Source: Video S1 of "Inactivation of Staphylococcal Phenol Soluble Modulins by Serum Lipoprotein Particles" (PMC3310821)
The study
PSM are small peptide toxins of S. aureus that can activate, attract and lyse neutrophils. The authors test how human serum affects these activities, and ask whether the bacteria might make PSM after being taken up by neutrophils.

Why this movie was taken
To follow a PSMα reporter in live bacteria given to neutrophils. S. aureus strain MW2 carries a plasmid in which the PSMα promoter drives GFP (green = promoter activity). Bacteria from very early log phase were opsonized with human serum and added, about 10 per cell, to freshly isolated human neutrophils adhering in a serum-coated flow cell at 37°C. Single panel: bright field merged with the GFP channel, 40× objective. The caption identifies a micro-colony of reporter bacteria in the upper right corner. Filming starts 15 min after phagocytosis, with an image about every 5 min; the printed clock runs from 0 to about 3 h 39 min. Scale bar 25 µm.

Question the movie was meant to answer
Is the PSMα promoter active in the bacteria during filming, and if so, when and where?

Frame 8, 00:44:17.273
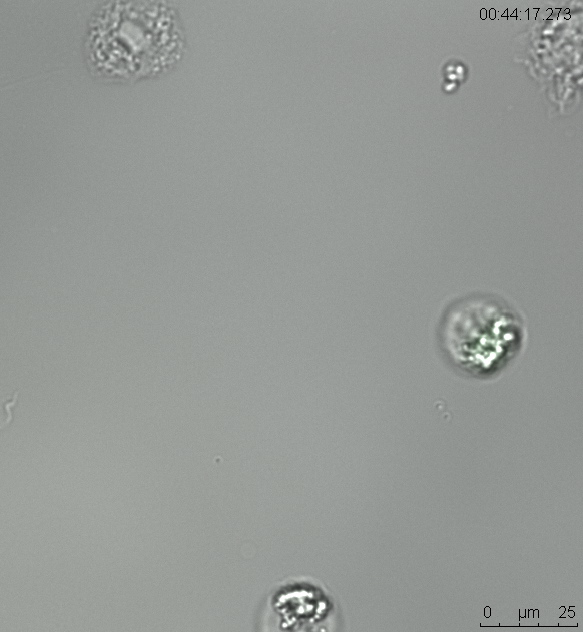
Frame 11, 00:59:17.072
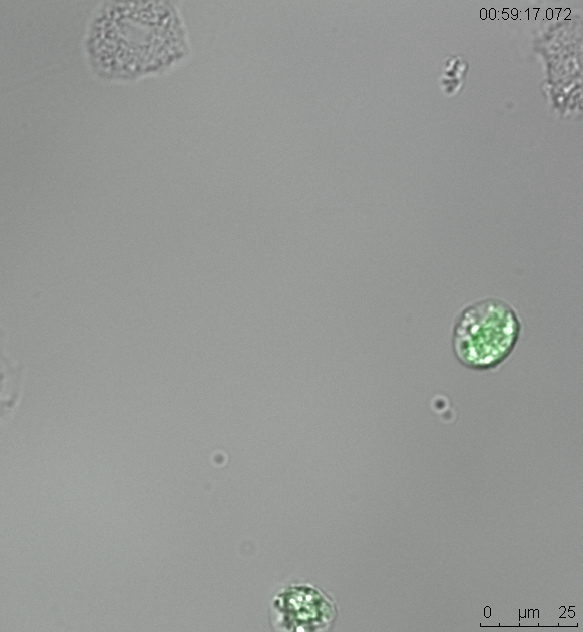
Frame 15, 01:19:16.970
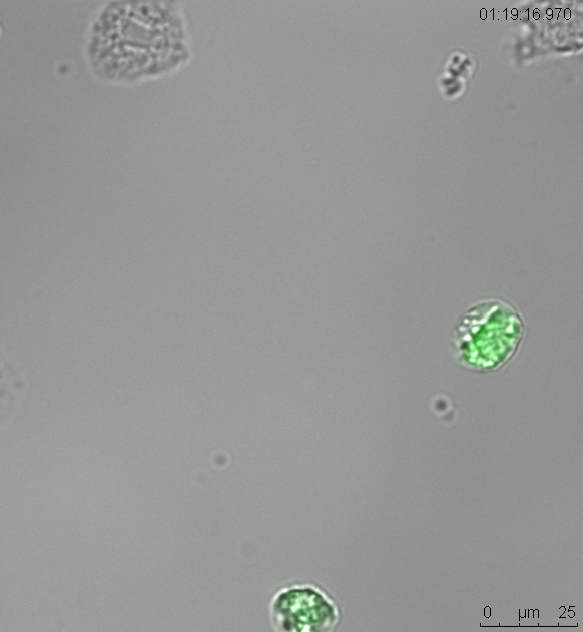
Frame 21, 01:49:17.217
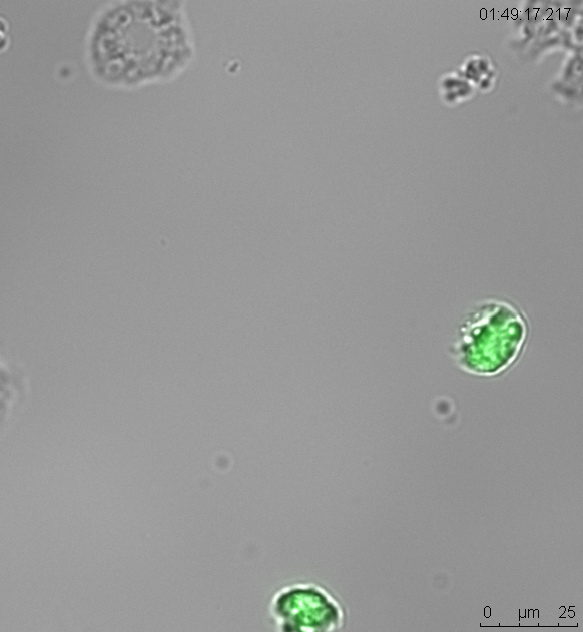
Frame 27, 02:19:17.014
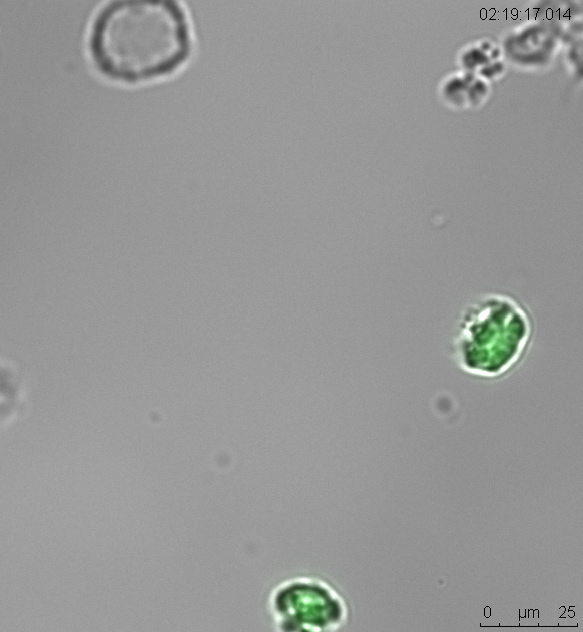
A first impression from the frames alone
Reporter is on in non-expanding host-associated bacteria and undetected in the growing extracellular colony. Seen: GFP appears in both round neutrophils from about clock 44-54 min and builds to a plateau. The nearby cluster enlarges many-fold and never shows GFP. Known: PSMα is driven by AgrA, so a dense colony would be expected to accumulate autoinducing peptide eventually. Inference: phagosomal confinement or starvation switches the promoter on, while flow, dilution or serum components keep it off outside. The movie thus appears to separate promoter output from both growth and crowding. Plasmid loss, or faint signal hidden by the clipped display background, could mimic this.

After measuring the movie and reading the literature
Toxin reporter glows inside neutrophils, not in colony
In this film a Staphylococcus toxin-gene reporter lights up in two neutrophils that took up bacteria, while one nearby free colony grows more than tenfold in area with no visible signal; the paper says this itself, and its image processing could hide a weak or moderate signal in the colony.

What cannot be tested comes first. There is one movie, with one identified colony, no unprocessed GFP, no second colour and no mutant or promoterless bacteria in neutrophils. The cause of the contrast is therefore inference.

What is seen is clear. Two of two round neutrophils turn green, the right one at clock 44 min and the bottom one by 54 min. Two other neutrophils, whose bacterial content is unknown, do not. The one colony grows 11.5 to 16.6 times in area, depending on threshold, doubling every 43-50 min, and shows zero green excess in all 32 frames from 12 to 43. In frames 7-11, before the display clips, it stays within 0.3 level of its surroundings, while the same measure finds the host signal. The observation is real.

It is also the authors' own. The legend points to a growing micro-colony 'which shows no PSM-alpha expression', and Figure 7 prints this field with the colony starred and dark.

The interpretation holds only in part. Separation of promoter activity from crowding conflicts with the paper's statement that outside bacteria do fluoresce when they form dense micro-colonies, data not shown. This colony may simply be below the quorum threshold. Flow is excluded because the channel was clamped, and serum is unlikely because bacteria were washed into RPMI with albumin, although the glass was serum-coated. 'Non-expanding' describes neutrophil outlines; growth inside cannot be judged.

Some measurements go against a firm negative. The green channel was adjusted to remove background, which falls from 16 levels to exactly zero by frame 12. Extrapolated, the hidden floor could be 33-40 levels deep by the end; then a colony up to roughly a third to half as bright as the hosts could go unseen, whereas host-level brightness would show (assumed gamma). The mid-movie dimming of both hosts follows bright-field blur of another cell, though a second focus proxy did not correlate. Host autofluorescence is not formally excluded.

The likeliest account is known biology: the agr-controlled promoter turns on earlier where signal peptide is confined, as the authors discuss. Geiger and colleagues show that psm expression after uptake needs the starvation-response enzyme RSH, and a single-cell study shows agr off when signal is washed away and on in diffusion-limited chambers. Deciding between these needs raw GFP, a constitutive second colour and agr or rsh mutants. Nothing biological is left as new.

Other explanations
1. Colony signal hidden by processing. FOR: green channel set to contrast +10, brightness -10, gamma 1.3. Toy calculation with assumed gamma direction: with a floor 10 levels deep the smallest visible colony signal is 11-27% of the host mean, at 30 deep 29-48%, at 40 deep 36-55%. Straight-line extrapolation of the early background fall gives 33-40 levels by the end, though the fall need not have stayed linear. A thinner colony would also look dimmer per pixel. AGAINST: brightness equal to the hosts would show at every depth tried. Weak or moderate signal hidden: about 35%; equal per bacterium: about 8%.
2. Plasmid loss. FOR: chloramphenicol is named for plate-reader cultures, not for the neutrophil assay. AGAINST: only 3.5-4 area doublings; the authors saw other dense colonies fluoresce. About 7%.
3. Autofluorescence of dying neutrophils. FOR: no promoterless control is described; green is smooth, no single cocci resolved; both cells changed shape before onset. AGAINST: the top-left neutrophil becomes ghost-like at frame 22 with 0 green; this is one cell. About 10%.
4. Focus. AGAINST: colony is sharp at frames 22 and 37-43 and still dark. About 3%.
5. Growth dilution or slow GFP maturation in the colony: contributory at most (established knowledge); not measured.

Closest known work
Nearest: PMC3310821 (opened; source): same cells, same contrast, stated in legend and figure; adds that dense outside colonies do fluoresce. Nothing biological is left as new; only the growth rate and the clipping caveat are added here.
PMC3510239 (passages opened; Geiger 2012): psm transcripts at 60 and 90 min in neutrophil-ingested bacteria depend on RSH; cites the source for promoter induction. Differs: qRT-PCR, no live outside colony.
PMC13458059 (passages opened; 2026): agr reporter stays off under flow without added signal in three of four agr types, and autoinduces in diffusion-limited chambers. Differs: no neutrophils, P3 promoter.
PMC4176147 (passages opened; review): PSM and LukAB lyse neutrophils from within.
PMC3573103, PMC4420250 (search openings only): apolipoprotein B blocks agr signalling.
PMC4784422, PMC2982852: attempted, not in the open collection.

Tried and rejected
Colony green above its ring before clipping: none, values slightly negative at frames 5-6. Late colony green: zero in 32 of 32 frames, but clipped. Host dimming as promoter cycling: rejected; both cells dim together with bright-field blur, though a second focus proxy did not agree. Early claim that the bottom cell rises at frame 9: withdrawn, within noise. Early floor test used only 5-10 levels; deeper floors allowed by extrapolation weaken the negative. Left-edge cluster as replicate: not counted. Counting bacteria inside the host: not possible. Flow as cause: rejected, clamped. Focus as cause of the dark colony: rejected.

